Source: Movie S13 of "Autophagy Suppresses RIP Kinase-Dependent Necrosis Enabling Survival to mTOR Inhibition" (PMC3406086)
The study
The authors treat cultured human renal cancer cells with the mTOR inhibitor CCI-779 (temsirolimus), the lysosomal drug chloroquine (CQ, which blocks autophagy), or both, and test how the cells respond and by what mechanism.

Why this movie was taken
It belongs to a set of 16 movies covering two VHL-mutant lines (RCC4 and A498), each with or without re-expressed VHL, and each under four conditions: normal growth, CQ, CCI-779, or both drugs. This one is A498 without VHL under normal growth conditions, so no drug was added. It is a single-panel, greyscale transmitted-light view from an inverted microscope (it looks like phase contrast), with no fluorescent marker. Images were taken every 10 min for 30 h. No scale bar is given. The text printed at the top appears to be stage coordinates, not a clock.

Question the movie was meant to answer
How do A498 cells without VHL behave over 30 h without drug (number, shape, movement, division, survival), as a reference for the treated movies?

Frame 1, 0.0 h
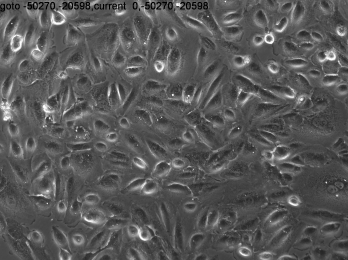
These are A498 cells, a human renal carcinoma line that lacks working VHL. VHL normally marks HIF-α for destruction in oxygenated cells; without it, HIF stays active (in A498 mainly HIF-2α, which is abundant in this line [PMC5007653]) and drives glycolytic and growth-factor genes. In fed cells, mTORC1 promotes protein synthesis and growth and holds autophagy down, while lysosomes complete whatever autophagic recycling continues. CCI-779 and chloroquine hit those two arms in the companion movies. Here neither is present, so this culture sets the baseline for division, movement and death; phase contrast cannot report HIF, mTOR or autophagic activity directly.

The population starts attached, well spread and nearly confluent, with spindle-shaped and polygonal cells packed against one another and only narrow gaps left. Cell size varies widely: among the small cells lie a few very broad, thin ones. One near the right edge appears to hold two nuclei, probably after failed cytokinesis, although fusion is possible; its thin margin reaches far out around them and looks almost featureless. Scattered round, refractile cells have pulled in from the substrate. Some may be in mitosis, but loosely attached or dying cells look similar, and only their later fate can decide. A few bright, granular clumps could be dead remnants or freshly divided, blebbing cells, so they do not by themselves show background death.

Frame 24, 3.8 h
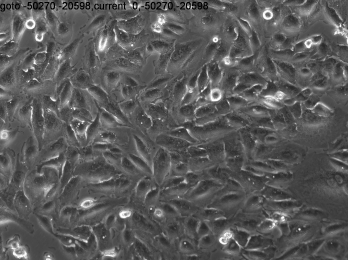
The unperturbed A498 cells are already dividing while the sheet flattens and rearranges. In the lower half, a long spindle cell draws in at 0.8 h, is round by 1.3 h, two-lobed at 1.5 h and a blebbing pair at 1.7 h, and has settled back by about 2.2 h. Another near the centre is oval at 2.8 h, a pair at 3.1 h, blebbing at 3.3 h and flat by 3.6 h, and several more follow the same course. Probably Cdk1-driven loss of focal adhesions and a stiffened actomyosin cortex round each cell up, and the daughters then re-attach. Many of the short-lived granular clumps are therefore blebbing daughters rather than dead material.

Between divisions, many compact, oval cells with broad halos become thinner and more angular, and bright, jagged margins trace many borders. These are probably ruffles and overlapping lamellipodia, made by Rac- and Arp2/3-driven actin assembly as neighbours jostle. The change builds gradually from about 1 h and could be continued spreading, or recovery from handling before imaging. Cells also extend into some gaps while others open, so this is local reshuffling rather than directed migration.

A few small round cells instead stay round, one at upper left from about 1.3 h. The broad, apparently binucleate cell stays spread and attached.

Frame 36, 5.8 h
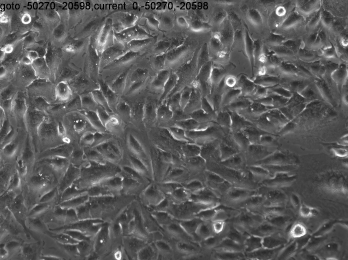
The A498 cells keep completing divisions without drug, several at about the same time. In a clear case, left of centre, a spindle-shaped cell draws itself in and is round by 4.8 h, two-lobed at 5.1 h, and a flattening pair by 5.5 h. At least three others go from round to paired at about the same time. As the contractile ring splits each cell, the daughters regain adhesions and flatten. One pair blisters at its surface before spreading. Blebbing alone could suggest apoptosis, but recovery fits dividing cells releasing cortical pressure.

A larger cell at upper left behaves differently. It draws in by about 4.8 h and is nearly round at 5.1 h, but then stays a compact, partly attached body without splitting, so it may be slow to enter mitosis or delayed within it.

Two small round cells near the top stay round throughout, so they may be arrested, loosely attached or dying. The sheet stays attached, and neighbours fill the lower-left gap while another opens near the top, so local rearrangement continues. No widespread death is visible.

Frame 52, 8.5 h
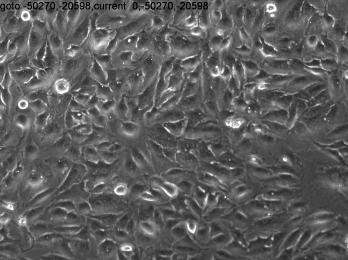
A498 cells are dividing rapidly, and daughters settle back into the sheet. Cells in several regions round up, split into blistering pairs within about half an hour, then flatten over roughly the next half-hour. A large round cell at lower right at 5.8 h does this by 6.6 h; another near the top does so between 6.3 and 7.1 h. Probably, actomyosin pressure still detaches membrane from cortex as adhesions re-form.

The large upper-left cell that drew in near 5 h throws out a pale, bleb-like bulge from about 6.1 h, becomes fully round by 6.6 h and has not divided at 8.5 h. It may be held at the spindle checkpoint, perhaps with extra chromosomes, though phase contrast cannot show that. A few small round cells never respread, so their viability remains uncertain.

The upper-right gap closes, probably through spreading plus added daughters. The smooth area near the right edge is not a gap: it is mostly the thin margin of the broad binucleate cell, whose nuclei lie within it, and smaller neighbours stop along its border. Without drug, proliferation clearly outpaces visible loss.

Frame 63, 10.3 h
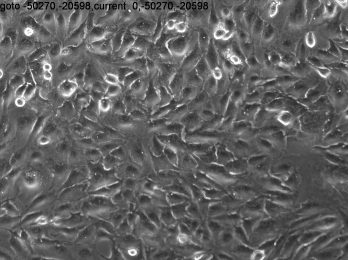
The large upper-left A498 cell, fully round for nearly three hours, now leaves that state without visibly dividing. It stays round from about 6.6 to 9.4 h, then widens into an angular, re-adhering body that still looks single at 10.3 h. This fits mitotic slippage, in which cyclin B slowly falls until the cell exits, or failed cytokinesis; either could produce the broad, polyploid cells seen at the start. Prolonged rounding for another reason remains possible, since chromosomes are not visible.

Its neighbours divide normally. One rounds up by 8.8 h, is two-lobed and blistering by 9.1 h, and has become two spread daughters side by side by 10.3 h. Others, below it and in the lower half of the sheet, follow the same course, and a fresh pair appears at upper left at 10.3 h. New divisions keep starting, so the population is cycling asynchronously.

Two small round cells at left still do not respread. The upper one has been round for about nine hours, far longer than a normal mitosis here, so it looks arrested, loosely attached or dying; the lower one has been round since about 8 h. No wave of death is visible, and the binucleate giant at right stays spread.

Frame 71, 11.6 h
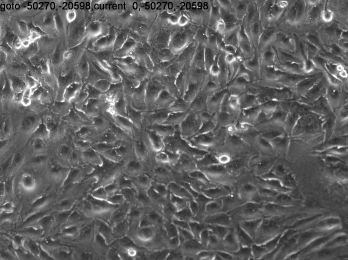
The untreated A498 sheet keeps dividing asynchronously. The clearest case, at upper left, is fully round at 10.4 h, two-lobed by 10.8 h, blistering at 10.9 h and flattened back into the sheet by 11.6 h. A cell right of centre rounds by 11.1 h and is a blebbing pair by 11.4 h, while a fresh round cell appears nearby.

Mitotic timing varies between cells. One left-centre neighbour stays round from 10.3 to 11.4 h, then becomes a blebbing cluster at 11.6 h. That is probably late cytokinesis after slow spindle-checkpoint satisfaction, but apoptosis would look similar until daughters respread.

The large cell that left its nearly three-hour rounding is now flatter and elongated, without visibly splitting, so mitotic slippage or failed cytokinesis remains plausible. It is evidently adhering rather than dying.

The small upper-left cell that stayed round for about nine hours turns granular and lobed from 10.4 to 10.6 h, while a neighbour rounds and divides against it. Death is possible, but a late mitotic exit would look alike. The lone round cell at the bottom still does not respread, so slow background loss is possible. The binucleate giant stays spread at the right edge.

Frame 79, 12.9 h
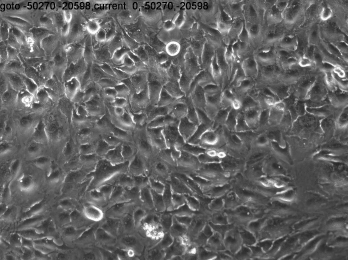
The untreated A498 culture remains strongly proliferative, and its broad cells enter mitosis too. A very broad cell near the top pulls in from 12.1 h, is round by 12.3 h and stays so at 12.9 h, leaving a patch of bare substrate. Its large rounded volume suggests, but does not prove, extra chromosomes. Another large cell, low in the sheet, is round from 12.1 to 12.8 h, then erupts into a blebbing cluster at 12.9 h, probably starting cytokinesis.

The left-centre blebbing cluster flattens promptly after 11.6 h, favouring late division over apoptosis. Two cells right of centre round, bleb and largely resettle by 12.8 h. In contrast, a round cell just below splits around 12.4 h into daughters still compact at 12.9 h. At far left, the small cell that stayed round for about four hours begins to bleb at 12.1 h and is still blebbing at 12.9 h, so death remains possible there.

Near the upper left, a cell rounds at about 11.5 h, divides by 11.9 h and leaves two teardrop-shaped daughters that are already attached. At right, bordering cells advance as the thin margin of the binucleate giant narrows.

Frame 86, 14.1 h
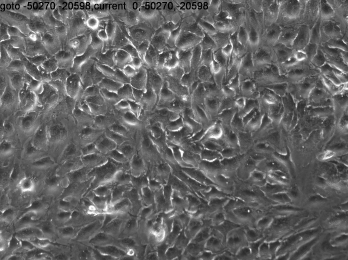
The largest A498 cells can complete division and quickly reclaim their substrate. The very broad cell near the top leaves its long rounding between 12.9 and 13.1 h as two blebbing lobes. These become ragged by 13.3 h, and by 13.8 h two separate daughters are spreading over the bare patch. The abrupt switch fits anaphase onset once the spindle checkpoint is satisfied, then integrin re-adhesion and Rac-driven protrusion. So size alone does not force mitotic slippage, though chromosome segregation remains unseen.

A smaller lower-centre cell is round at 13.1 h, blebs at 13.6 h and is nearly flat by 13.9 h. The lower-left oval cell breaks into a blebbing, spreading cluster by 13.6 h, while the compact pair right of centre resettles.

The lower far-left cluster also flattens, favouring late division over the death I considered. The big cluster low in the sheet instead condenses into one bright, partly attached body, so failed cytokinesis is possible. An upper-left cell stays round from about 13 h. At right, the binucleate giant's thin margin keeps giving way to narrow neighbours that converge on it.

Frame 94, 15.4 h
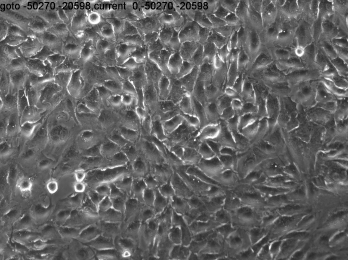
Freshly divided A498 cells are rejoining the sheet while others round up. The daughters of the very broad cell stop blebbing by 14.6 to 14.8 h and become flat, closely bordered cells, probably as the membrane re-anchors to cortical actin and adhesions mature. The big, bright body low in the sheet also flattens by about 14.9 h. It therefore survived, but crowding hides whether it split, so failed cytokinesis stays open.

Left of centre, two adjacent spread cells draw in together from about 14.6 h and form a compact, round pair by 15.2 h. No single round mother precedes them, so these may be sisters entering mitosis nearly in step rather than a new division.

Three refractile round cells appear at left between 15.2 and 15.4 h. Spread cells occupied that place at 15.2 h, and a smooth, bare patch now lies between the bodies, so resident cells probably retracted together into mitosis; loose cells drifting in would not bare the substrate. The spiky far-left cell and the upper-left cell remain round, so delay or death is possible. Spreading neighbours push the binucleate giant's margin back further.

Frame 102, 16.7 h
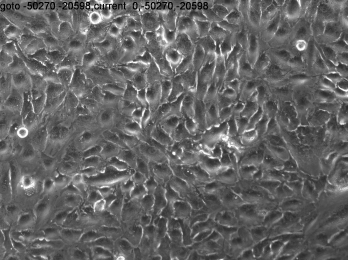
The untreated A498 cells complete a cluster of divisions. The three cells that rounded together at left all stay round to 15.6 h; by 15.9 h one is two-lobed and the adjacent two have become a blebbing cluster. The first blebs by 16.1 h, and the group is nearly flat by 16.7 h. Their close timing could reflect shared ancestry, since sister cells often keep similar cycle lengths, or simply chance.

Right of centre, one cell is round by 16.1 h and blebbing at 16.6 h, while its neighbour, round at 16.2 h, blebs at 16.7 h. A cell near the top follows the same course, and a larger cell below it is drawing in, possibly entering mitosis.

The compact left-centre pair resettles by about 15.9 h without a visible split, weakening my idea of sister mitoses. A newly rounded far-left cell stays round from 15.6 h, while the spiky cell below it and the upper-right round cell do not respread, so delay or death is possible. At the right edge, the binucleate giant thickens as its margin draws in, though it is still attached.

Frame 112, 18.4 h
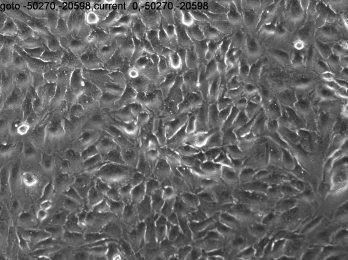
The untreated A498 cells keep dividing, and a lower-left cell shows how fast mitosis can be. It is still angular and drawing in at 17.6 h, round by 17.9 h, two-lobed by 18.1 h and a compact pair at 18.4 h. The tapering tails at 17.6 h are probably retraction fibres, which hold integrin contacts that can guide daughter respreading. The blebbing cells right of centre mostly flatten by 17.2 h, supporting late division over death.

Other rounding cells take a different course. Two larger cells near the top become compact but remain oval and partly attached; the lower one has not divided in about 1.7 h, weakening my suggestion that it was entering mitosis. Crowding or slow mitotic entry could explain this. A smaller neighbour rounds up by 17.9 h but looks smaller at 18.4 h without splitting, so mitosis and death both remain possible.

The far-left cell, round since 15.6 h, becomes slightly angular, perhaps re-adhering. The spiky cell below it and the upper-right round cell still do not respread, and no wave of death appears.

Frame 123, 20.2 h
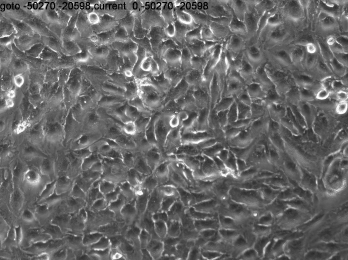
Background death now becomes more convincing within the dividing A498 culture. The small round cell near the top stays round to 18.7 h, then breaks into granular material by 19.1 h; a shrunken, refractile remnant persists at 20.2 h with no daughters respreading. This favours apoptosis over mitosis, perhaps with caspases dismantling the cortex, though no death marker is present. The far-left cell round since 15.6 h also becomes granular at 20.2 h; it could be dying or beginning a late, blebbing mitotic exit. The spiky cell below it, in contrast, flattens into a broader, attached cell, so it survived its long contraction.

The larger neighbour of the small cell becomes fully round by 19.1 h, then flattens by 20.2 h without a visible split, so slippage, failed cytokinesis or temporary detachment remain possible.

Elsewhere, the lower-left daughters resettle by 19.1 h. A left-centre cell is round at 19.6 h, blebbing at 19.9 h and nearly flat at 20.2 h. At far left, a round cell becomes a compact pair by 20.2 h beside another freshly rounded cell. Losses therefore stay scattered while proliferation continues.

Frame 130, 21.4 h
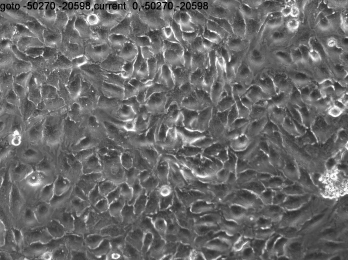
The binucleate giant at the right edge enters mitosis during this interval, and its exit looks abnormal. It appears to be the same broad cell seen at the start, having held its place while its margin slowly drew in. Still attached with a ruffled margin at 20.6 h, it is fully round by 20.9 h and erupts into many blebs between 21.0 and 21.2 h. It remains a large blebbing mass at 21.4 h. Anaphase onset with violent cortical contraction could explain this, but so could death in or just after mitosis; only respreading will tell. Near the upper right, a large oval cell resolves by 21.2 h into about three rounded bodies, suggesting a multipolar division, perhaps from extra centrosomes, although a large bleb could mimic a third daughter.

Smaller cells divide normally: the far-left group blebs at 20.6 h and is flat by 20.9 h, while a central cell is two-lobed at 20.9 h and spreading by 21.2 h. The granular far-left cell bursts into a wide blebbing cluster at 20.6 h, then condenses into a bright, two-lobed body by 21.2 h. It has not respread, so death and a slow mitotic exit both remain possible.

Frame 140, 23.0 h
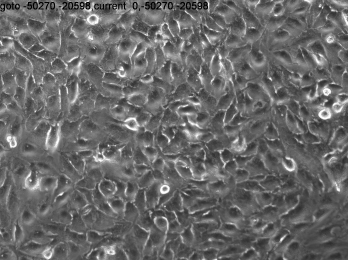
The giant A498 cell at the right edge survives its violent blebbing, so I now favour mitotic exit over death. Its blebs give way to smooth, bright margins by 21.7 h. By 22.5 h it is flattening, and at 23.0 h it lies thin with a tapering tail, probably as the membrane re-anchors to cortical actin and integrin adhesions rebuild. One main body is visible but the field cuts it off, so division or failed cytokinesis remains open. The three upper-right bodies also respread by about 21.9 h, which means they were viable, though a multipolar division stays unproven.

Smaller cells still divide quickly: one near the right edge is round at 22.2 h, blebbing at 22.5 h and largely flat at 23.0 h. A broad cell beside the giant draws in abruptly between 22.7 and 23.0 h, as does another at left, probably entering mitosis. A bright cell nearby at right stays round throughout, so mitotic delay or dying remains possible. The far-left cell that blebbed at 20.6 h stays condensed and two-lobed, so its fate is still undecided.

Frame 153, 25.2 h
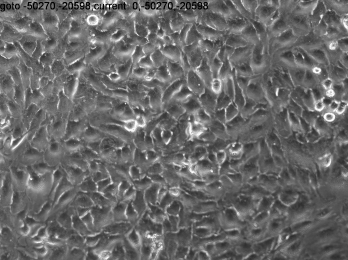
The untreated A498 cells keep completing divisions at full density, confirming both predicted mitotic entries. The left cell is a blebbing pair by 23.4 h and flat by 24.2 h; the broad cell beside the giant blebs at 23.4 h and resettles by 23.7 h. A small lower-centre round cell splits by 23.7 h and respreads with little blebbing, suggesting that cortical pressure at division varies between cells.

At lower left, neighbouring cells draw in by 24.2 h, briefly baring substrate, then bleb by 24.5 h and mostly flatten by 25.2 h. Another lower-centre cell, round at 24.9 h, is now blebbing.

Round bodies accumulate near the right edge, with several extra by 24.9 h. They could be mitotic cells, poorly attached daughters or drifting dying cells; respreading must decide. The two compact cells left of centre stay refractile for an hour without dividing. At far left, the condensed cell that blebbed at 20.6 h is replaced between 23.4 and 24.2 h by a slender spindle with a small bright body attached. It probably re-adhered, which weakens the case for its death, though a neighbour sliding into its place is possible. Visible loss remains scattered beside much commoner division.

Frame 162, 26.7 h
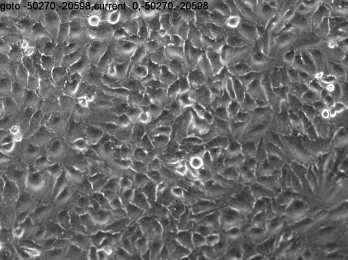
The untreated A498 sheet produces another cluster of divisions. Near the centre, a cell round at 25.5 to 25.7 h is a blebbing pair by 25.9 h and two flattening daughters by 26.5 h; the cell above it is two-lobed at 25.5 h and resettles by about 26.2 h. A right-of-centre cell draws in at 25.7 h, blebs at 26.2 h and is flat by 26.5 h. At left, rounded cells become compact pairs by 26.7 h. A larger lower-centre cell, round since 26.2 h, has not yet divided.

The right-edge cluster is mixed: at least two bodies bleb at 25.5 to 25.7 h and disappear into the sheet by 25.9 h, favouring mitosis, while several others stay round, so delay, poor attachment or dying remains possible. The compact left-of-centre cells gradually flatten without a visible split, so they remained viable.

Narrow cells fan around a smooth area near the right edge, which could be free substrate but may equally be the thin margin of another broad cell. Proliferation thus continues despite crowding, with no wave of death.

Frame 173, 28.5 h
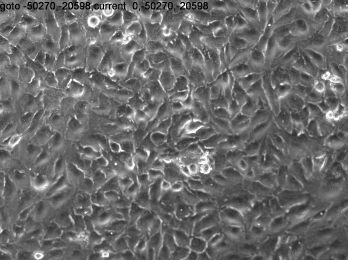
The untreated A498 cells keep dividing, but one large cell now leaves its rounding abnormally. The lower-centre cell, round since 26.2 h, stays so to 27.0 h, erupts into many blebs by 27.3 h and is still blebbing at 28.5 h. Most daughters here settle within about half an hour. Uncontrolled actomyosin contraction at a failed or multipolar exit could explain this, but so could death in or just after mitosis. The giant right-edge cell recovered from similar blebbing, so respreading must decide.

Its neighbours divide normally. A round cell near the top right of centre is blebbing and two-lobed at 27.0 h and back in the sheet by 27.3 h; a bottom-right-corner cell follows between 27.3 and 27.8 h. The left pairs flatten quickly, supporting completed division, while a lower-left cell begins blebbing by 28.5 h.

One upper-left cell has now stayed round for about 15 h at nearly constant size. That is far longer than any completed division here, so a weakly attached, arrested or slowly dying cell is likelier than an ordinary mitotic delay. Bodies in the right-edge cluster persist and some become granular, making scattered death more likely there, though late division remains possible.

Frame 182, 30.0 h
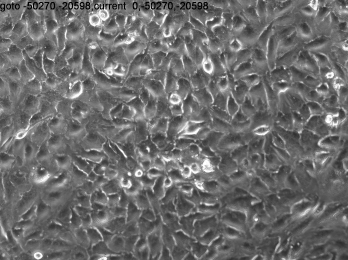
The untreated A498 cells finish the 30 h still dividing, with death scattered. A round cell beside a larger one at upper left blebs by 29.2 h and has flattened by 29.8 h; one near the top and another near the right edge also bleb and resettle. Last interval's lower-left blebbing cell is flat by 29.0 h, favouring completed division. Several spread cells draw in near the end, probably entering mitosis, while a central cell has stayed round without splitting since 29.2 h.

The large lower-centre cell does not recover as the right-edge giant did. About 2.7 h after blebbing began, it is a dense, bright clump beside two round bodies, so death in or after mitosis now seems likelier, though its fate lies beyond the movie. A smaller cell to its left steadily shrinks into a bright, round body, suggesting apoptosis or crowding-driven extrusion. The upper-left cell round since about 13 h has neither divided nor fragmented.

The baseline is therefore frequent division, local rearrangement, occasional abnormal mitotic exit and sporadic loss, without showing mTOR or autophagic activity.

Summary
A498 cells lack VHL, so HIF signalling should stay active, while fed mTORC1 supports growth; phase contrast shows neither. What it shows is the resulting behaviour. The attached, nearly confluent cells flatten and rearrange from about 1 to 4 h, with ruffled borders that probably reflect actin-driven protrusion. Complete divisions are visible from about 1 h and continue asynchronously to 30 h. A typical cell rounds, splits into blebbing daughters and respreads within roughly an hour, as adhesions are released and rebuilt around cytokinesis. Large cells vary: one at upper left stays fully round for nearly three hours and re-adheres without visibly splitting (6.6 to 9.4 h), another divides at about 13 h, and a binucleate giant at the right edge rounds, blebs violently at 21 h yet respreads by 23 h. Death is scattered: a small round cell fragments at about 19 h, and a large lower-centre cell probably fails after 27 h. A few cells stay round for many hours, one for about 17 h to the end, with unknown viability. The sheet becomes more tightly packed but never collapses.

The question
The movie answers this partly. Division, shape and survival are clear by eye: without drug, A498 cells divide throughout, become compact and polygonal, and mostly survive. Compare 0.0 h with 16.7, 23.0 and 30.0 h for packing; 0.8–2.2, 4.8–5.5, 12.9–13.8 and 25.5–26.5 h show divisions, and 18.7–20.2 h shows probable death. Movement is mostly local shuffling and spreading into spaces, without evident collective migration. Numbers appear to rise, but whole-field counts were not made, cells cross the field edges, and crowding hides many outcomes. One field cannot give reliable rates, and the effects of VHL or drugs need the companion movies.

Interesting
Large cells often leave mitosis abnormally. Slippage or failed cytokinesis could sustain polyploidy. The right-edge giant appears to be the binucleate cell seen at 0 h: it holds its place, its thin, almost featureless margin filling what looks like a gap at right, draws in gradually and then rounds at 20.7–20.9 h. A binucleate cell therefore probably re-enters mitosis here, although its nuclei are not visible throughout. The abnormal exits are moderately certain, their causes uncertain. H2B and tubulin imaging, with centrosome staining, would test this.

Daughters bleb vigorously before respreading. In other cells, actomyosin is cleared from the poles at mitotic exit [PMC8490981]; here blebbing could vent cortical pressure while membrane–cortex attachment recovers. The blebbing is clear, its mechanism inferred. It warns against scoring blebs as apoptosis in treated movies: a far-left cell that turned granular at 20.2 h and blebbed widely at 20.6 h seems to re-adhere as a spindle by 24.2 h. Myosin and ezrin reporters, ROCK inhibition and a caspase dye would help.

Division continues in a crowded sheet, suggesting weak contact inhibition, perhaps helped by VHL loss. Continued division is well supported; the link to VHL is speculative. Cell counts, FUCCI and YAP imaging against density in matched VHL-restored cells, plus HIF-2α knockdown, would test it.

